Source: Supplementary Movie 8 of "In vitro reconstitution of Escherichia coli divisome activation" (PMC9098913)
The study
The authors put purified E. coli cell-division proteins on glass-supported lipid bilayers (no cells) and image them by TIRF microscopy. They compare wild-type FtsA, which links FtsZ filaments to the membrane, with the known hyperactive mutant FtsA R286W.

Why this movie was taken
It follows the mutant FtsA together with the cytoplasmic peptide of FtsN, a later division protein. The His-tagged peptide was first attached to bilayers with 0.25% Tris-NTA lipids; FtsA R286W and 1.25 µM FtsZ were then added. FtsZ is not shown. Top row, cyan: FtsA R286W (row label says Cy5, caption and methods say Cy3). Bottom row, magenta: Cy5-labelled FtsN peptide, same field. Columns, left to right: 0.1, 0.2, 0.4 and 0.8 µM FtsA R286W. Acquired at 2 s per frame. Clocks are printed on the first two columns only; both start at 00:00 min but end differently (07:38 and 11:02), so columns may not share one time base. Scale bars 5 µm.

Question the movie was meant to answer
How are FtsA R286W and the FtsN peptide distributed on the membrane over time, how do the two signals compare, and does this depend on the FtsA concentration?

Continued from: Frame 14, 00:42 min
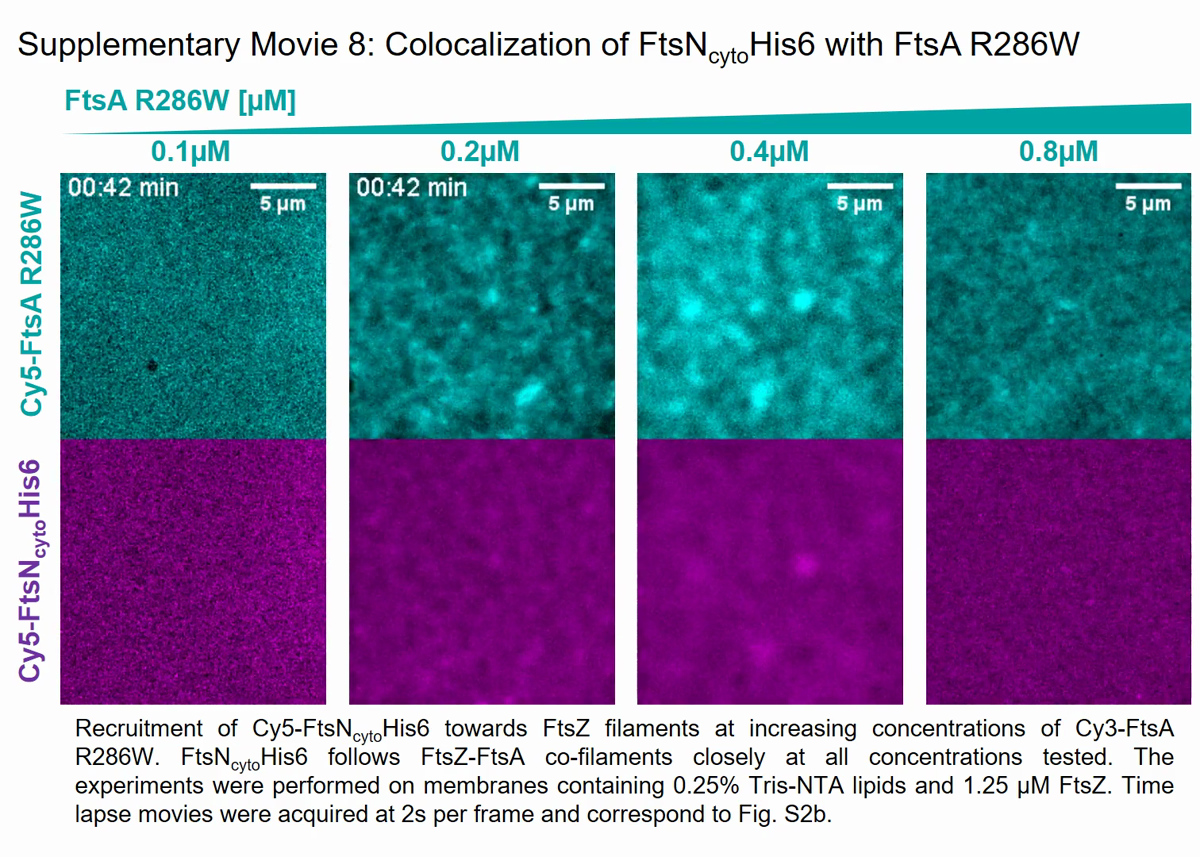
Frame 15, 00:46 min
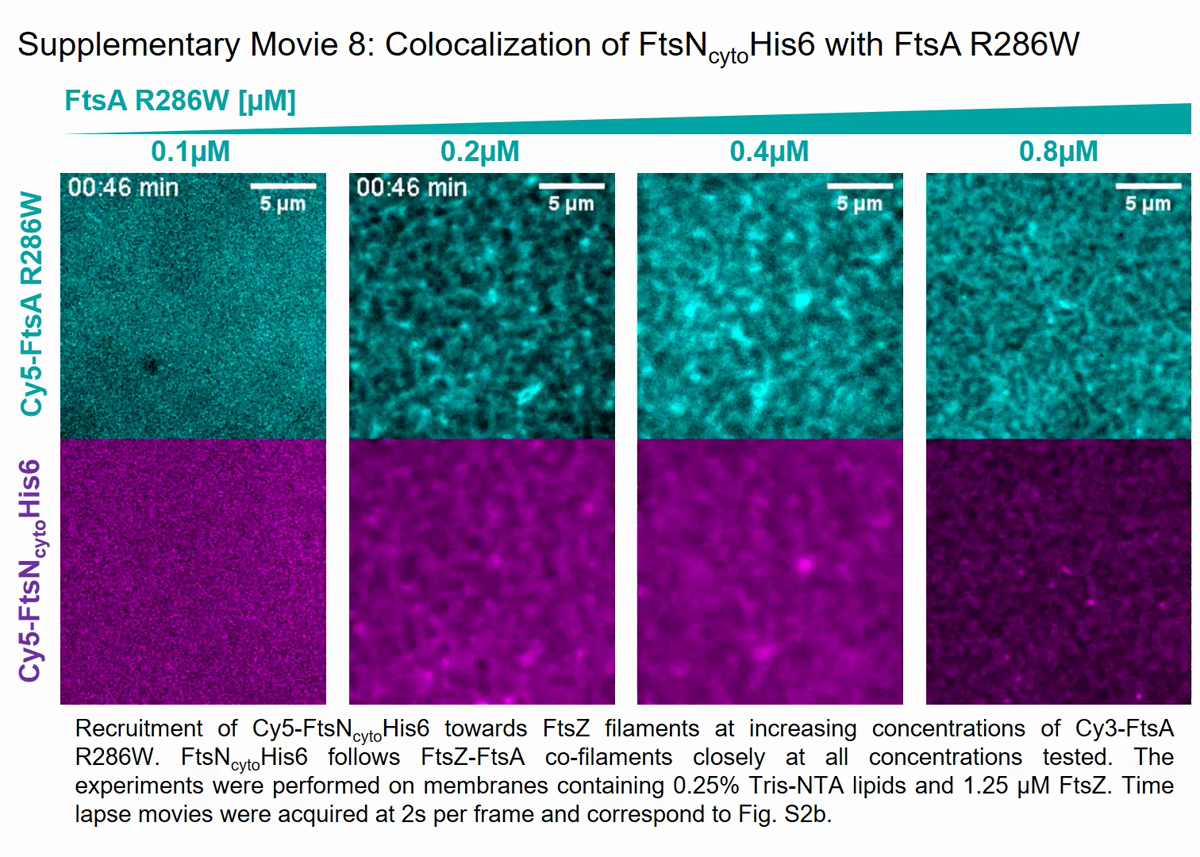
FtsA R286W now forms a membrane-wide network of short, curved, branching strands at 0.2, 0.4 and 0.8 µM, strengthening the case for co-assembly with FtsZ. The mesh is finest and densest at 0.8 µM, while 0.4 µM keeps bright nodes at the old deposits. Because patches sharpen in place, one resolving into a small elongated loop at 0.2 µM where a bright cluster already lay at 00:00, focus recovery explains much of this 4 s change and hides when assembly began.

The FtsN peptide follows the whole mesh, not just a few points. At 0.2 and 0.4 µM its blurred mottling matches the FtsA strands closely (correlation about 0.85) over a high background, and at 0.8 µM its faint texture follows them almost as well (about 0.7). That is what capture of the mobile peptide by filament-bound FtsA should produce. The brightest 0.8 µM peptide spots lack clear FtsA partners. Its background there also drops more than local recruitment should cause, so lost haze or altered illumination is likelier than peptide leaving.

At 0.1 µM, FtsA's dark gap blurs, and neither layer organises.

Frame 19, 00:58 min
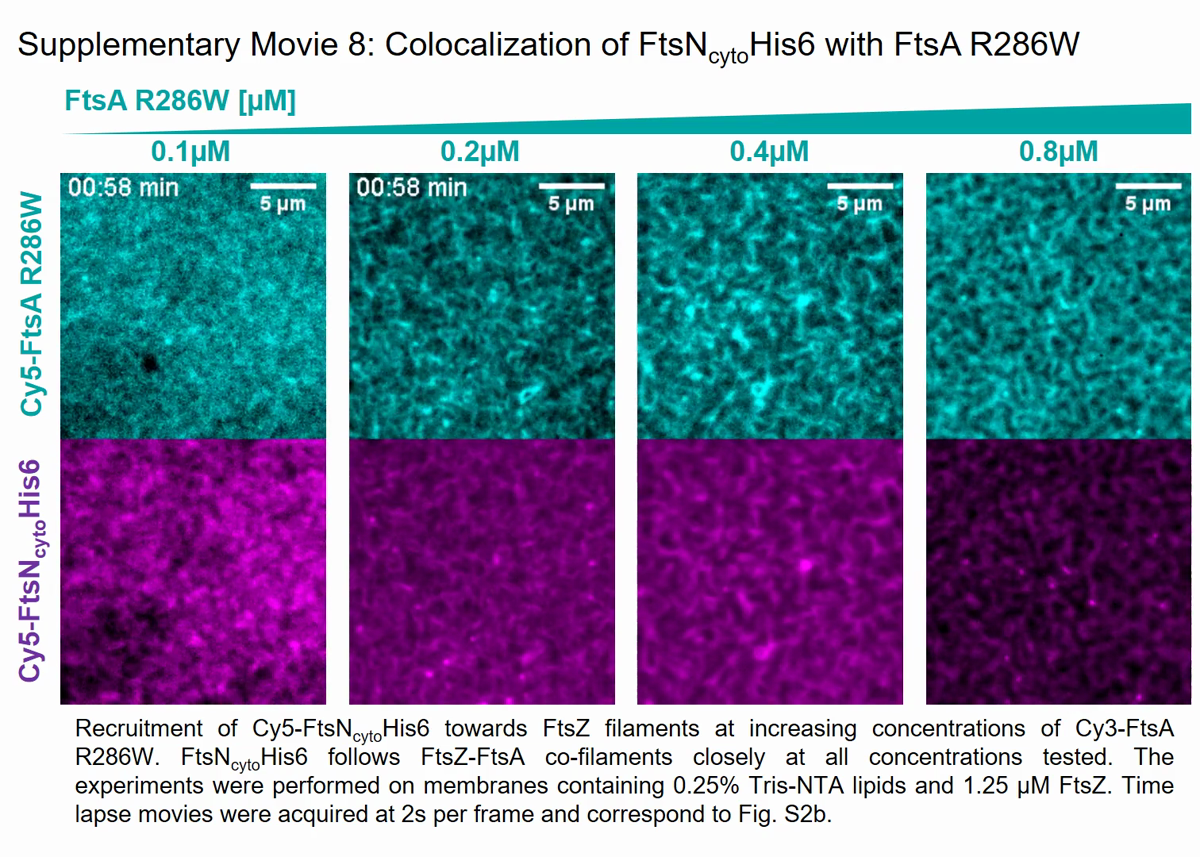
FtsA R286W now appears to hold the FtsN peptide at all four doses. At 0.2, 0.4 and 0.8 µM the peptide sharpens from mottling into thin, curved strands that follow the FtsA mesh. Its strands are most visible at 0.4 µM, but after allowing for the high background the match at 0.2 µM is nearly as close. Because the anchored peptide can diffuse laterally, capture by filament-bound FtsA would produce this within seconds. Refocusing could reveal such a match, but would not create it. Both main 0.4 µM nodes persist, as does the 0.2 µM loop. At 0.8 µM the FtsA mesh looks coarser, through either bundling or slight defocus.

At 0.1 µM both layers come back into focus between 00:52 and 00:58 with a shared fine, patchy texture. The peptide looks cloudy and no strands are resolved, yet its local highs and lows coincide with those of FtsA (correlation almost 0.8, from none at 00:48). Sparse or short co-filaments holding peptide would give this. The peptide's darkest area now overlaps FtsA's dark gap.

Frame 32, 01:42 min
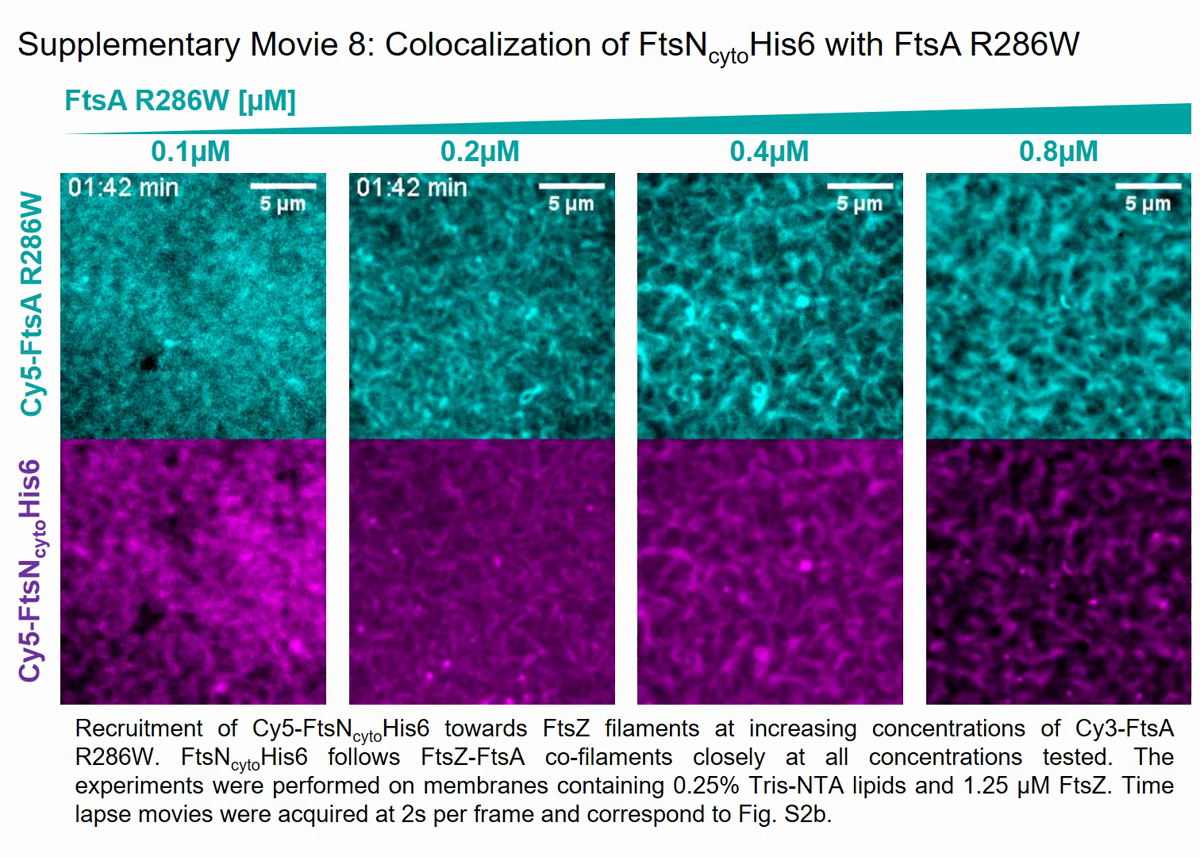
The FtsA R286W networks remodel over these 44 s, and the FtsN peptide keeps following them at every dose. Strands between the fixed 0.4 µM nodes change course and form more arcs and small loops. Filament turnover and realignment would do this, and treadmilling could drive it.

At 0.8 µM, FtsA gathers into thicker, curved bands around wider gaps, probably by bundling, although mild defocus may broaden them. The peptide's strands and curls become much clearer there. At 0.2 µM, the FtsA mesh fills in and loses contrast by about a third at its lowest, but the peptide pattern barely changes. Diffuse FtsA between strands or drifting focus in the FtsA channel would explain this better than loss of filaments. The peptide's strands stay faint but match FtsA closely, and its unchanging bright spots are mostly clusters already present at 00:00.

At 0.1 µM, both textures rearrange within about ten seconds and do so together, so the match is not a fixed unevenness of membrane or light. FtsA's gap stays nearly black while the peptide's dark patch contracts, so the gap looks specific to the FtsA signal rather than a hole in the bilayer.

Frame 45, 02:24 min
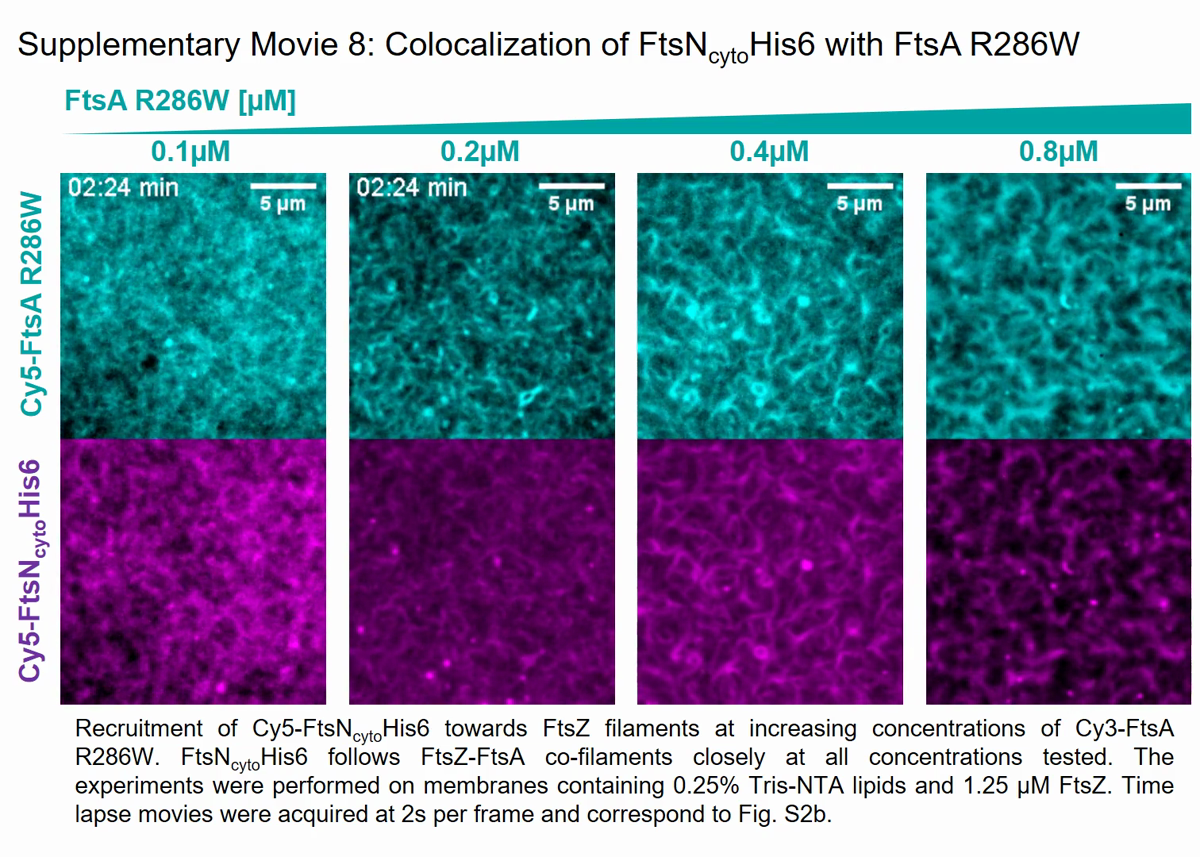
FtsA R286W at 0.1 µM becomes a faintly fibrous layer with curved strands, and the peptide's broad clouds become a finer mesh that follows it. Around 02:04 both thin along the same dark seam, which then largely fills in. With the two patterns still changing together, sparse co-filaments holding peptide are now the likeliest reading at this dose too. The peptide fills in over FtsA's gap, which persists, so a bilayer hole is unlikely.

At 0.2 µM, FtsA strands separate from a darker background, reversing the earlier filling-in. The peptide's contrast also improves, though less, so bundling or loss of FtsA between filaments may contribute, but a change of focus or haze would do the same. The peptide keeps faint, well-matched strands but dims overall, perhaps through bleaching.

At 0.4 µM, the peptide resolves into longer, wavy strands and a small ring beneath an FtsA ring. Strands rearrange around persistent nodes, as turnover would allow. At 0.8 µM, the thick FtsA bands rearrange with little further coarsening, and the peptide still follows them. They change more slowly than before 01:42, as expected if filaments are now held in larger bundles.

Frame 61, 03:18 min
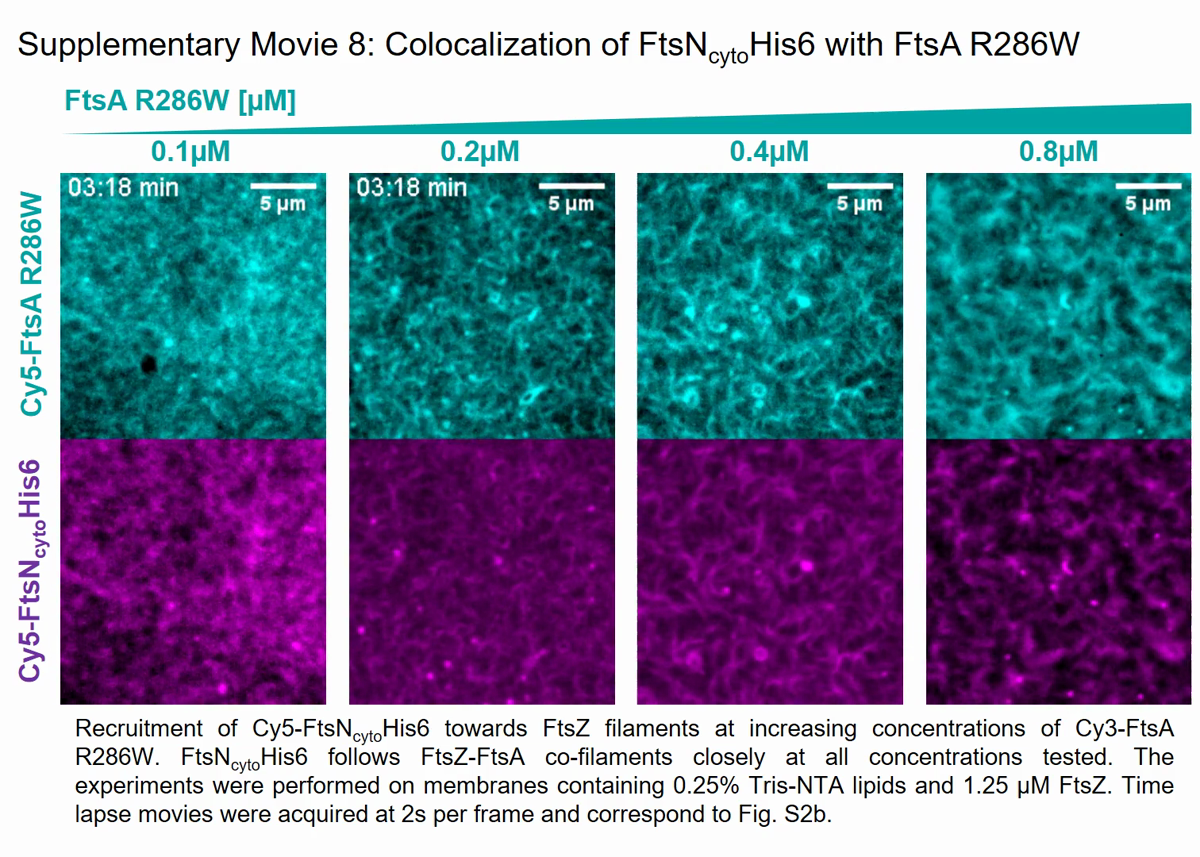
FtsA R286W networks keep turning over while the FtsN peptide stays with them at every dose. At 0.4 µM, long wavy strands give way to shorter, more crowded, curved ones, as filament turnover and realignment would produce. A bright node and a small ring persist in both signals, while the strands around them change course.

At 0.8 µM, strands widen again in both signals, by about a tenth in FtsA and less in the peptide, so bundling probably continues. FtsA also partly fills the gaps between its bands, while the peptide remains in distinct strands, with a shared bright curl. Extra FtsA may lie between bundles, but the FtsA channel drifting slightly out of focus would do the same. Meanwhile the peptide signal there climbs slowly, on strands and in gaps alike. At 0.2 µM, the FtsA mesh becomes finer and denser, while the peptide's strands stay faint but matched.

At 0.1 µM, both layers keep a fine texture and brighten along the same broad band. The band could be uneven illumination, but the fine texture rearranges within seconds in both, which illumination cannot explain. FtsA's gap is sharp and round, with a much weaker dip in the peptide.

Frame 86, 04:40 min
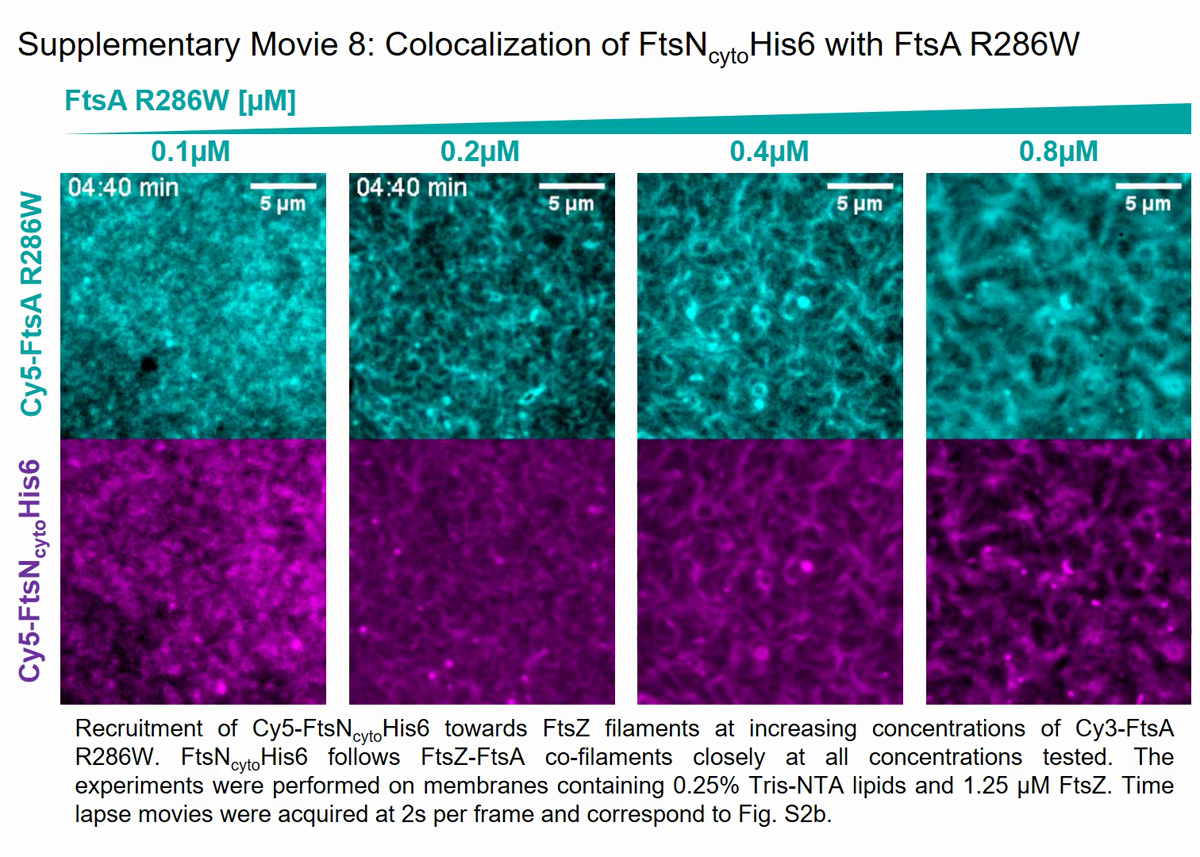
FtsA R286W and the FtsN peptide now behave like a network in constant renewal, and the more FtsA there is, the longer its pattern lasts. After 30 s, the FtsA pattern keeps about a third of its likeness to itself at 0.1 µM, under half at 0.2, two thirds at 0.4 and four fifths at 0.8, and the peptide pattern ages at nearly the same pace. Bundling, or stronger FtsA hold on the filaments, could slow renewal. At 0.2 and 0.4 µM, new FtsA signal tends to appear about 0.6 µm from earlier gains after 10 s and 1 µm after 20 s. An advance near 40 nm/s fits FtsZ treadmilling, modelled at 40 nm/s elsewhere [PMC10709145], though no single strand is followed and FtsZ is unseen.

The peptide keeps to the changing strands at every dose, as expected if its hold on FtsA is reversible and its lipid anchor lets it move. The bright 0.4 µM node and nearby ring stay put. At 0.8 µM strands widen further while the shared curl becomes a compact patch in both. At 0.2 µM, several fixed peptide spots dim, perhaps through bleaching.

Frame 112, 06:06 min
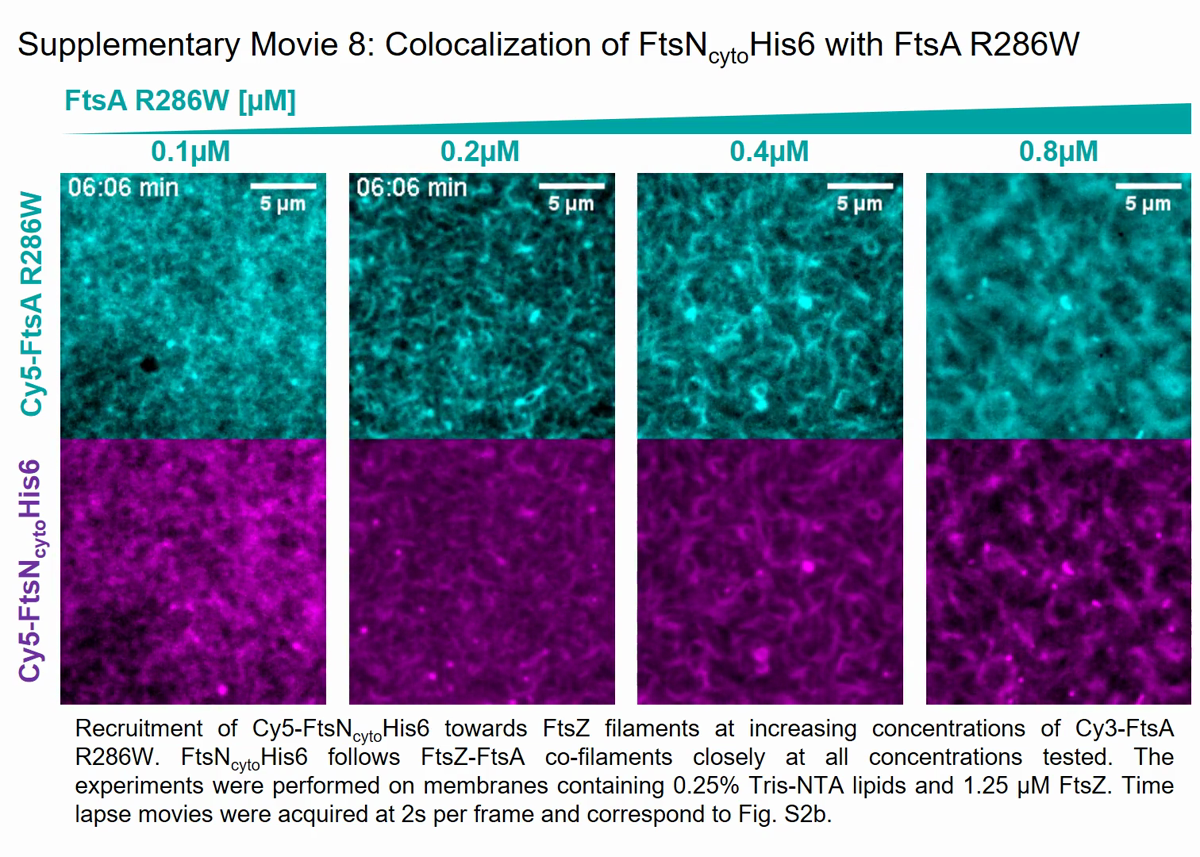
The FtsA R286W networks keep turning over at 0.2, 0.4 and 0.8 µM. Mesh size holds at 0.2 µM, and strands broaden only briefly at 0.4 µM. At 0.8 µM the strands are now about half as wide again as at 00:58 in FtsA, but only a fifth wider in the peptide. Bundling probably accounts for the shared part and drifting FtsA focus for the rest. Local gain and loss of filaments elsewhere probably balance.

At 0.4 µM, the FtsN peptide still follows the new, curved FtsA strands. The bright node stays put in both signals, while the nearby ring loses its clear outline. A separate FtsA ring farther from the node becomes a bright, compact loop over one of the original clusters, with peptide enriched at the same place.

At 0.8 µM, FtsA bands bend into a broad ring, probably from bundles curving or joining, and the peptide fainter but visibly outlines it. Their shared compact patch persists, and the peptide signal has kept climbing while FtsA has not. At 0.2 µM, peptide strands remain faint over a high background, consistent with much of it being unbound.

At 0.1 µM, both textures coarsen briefly together, then become fine again, more like defocus than bundling, and remain matched.

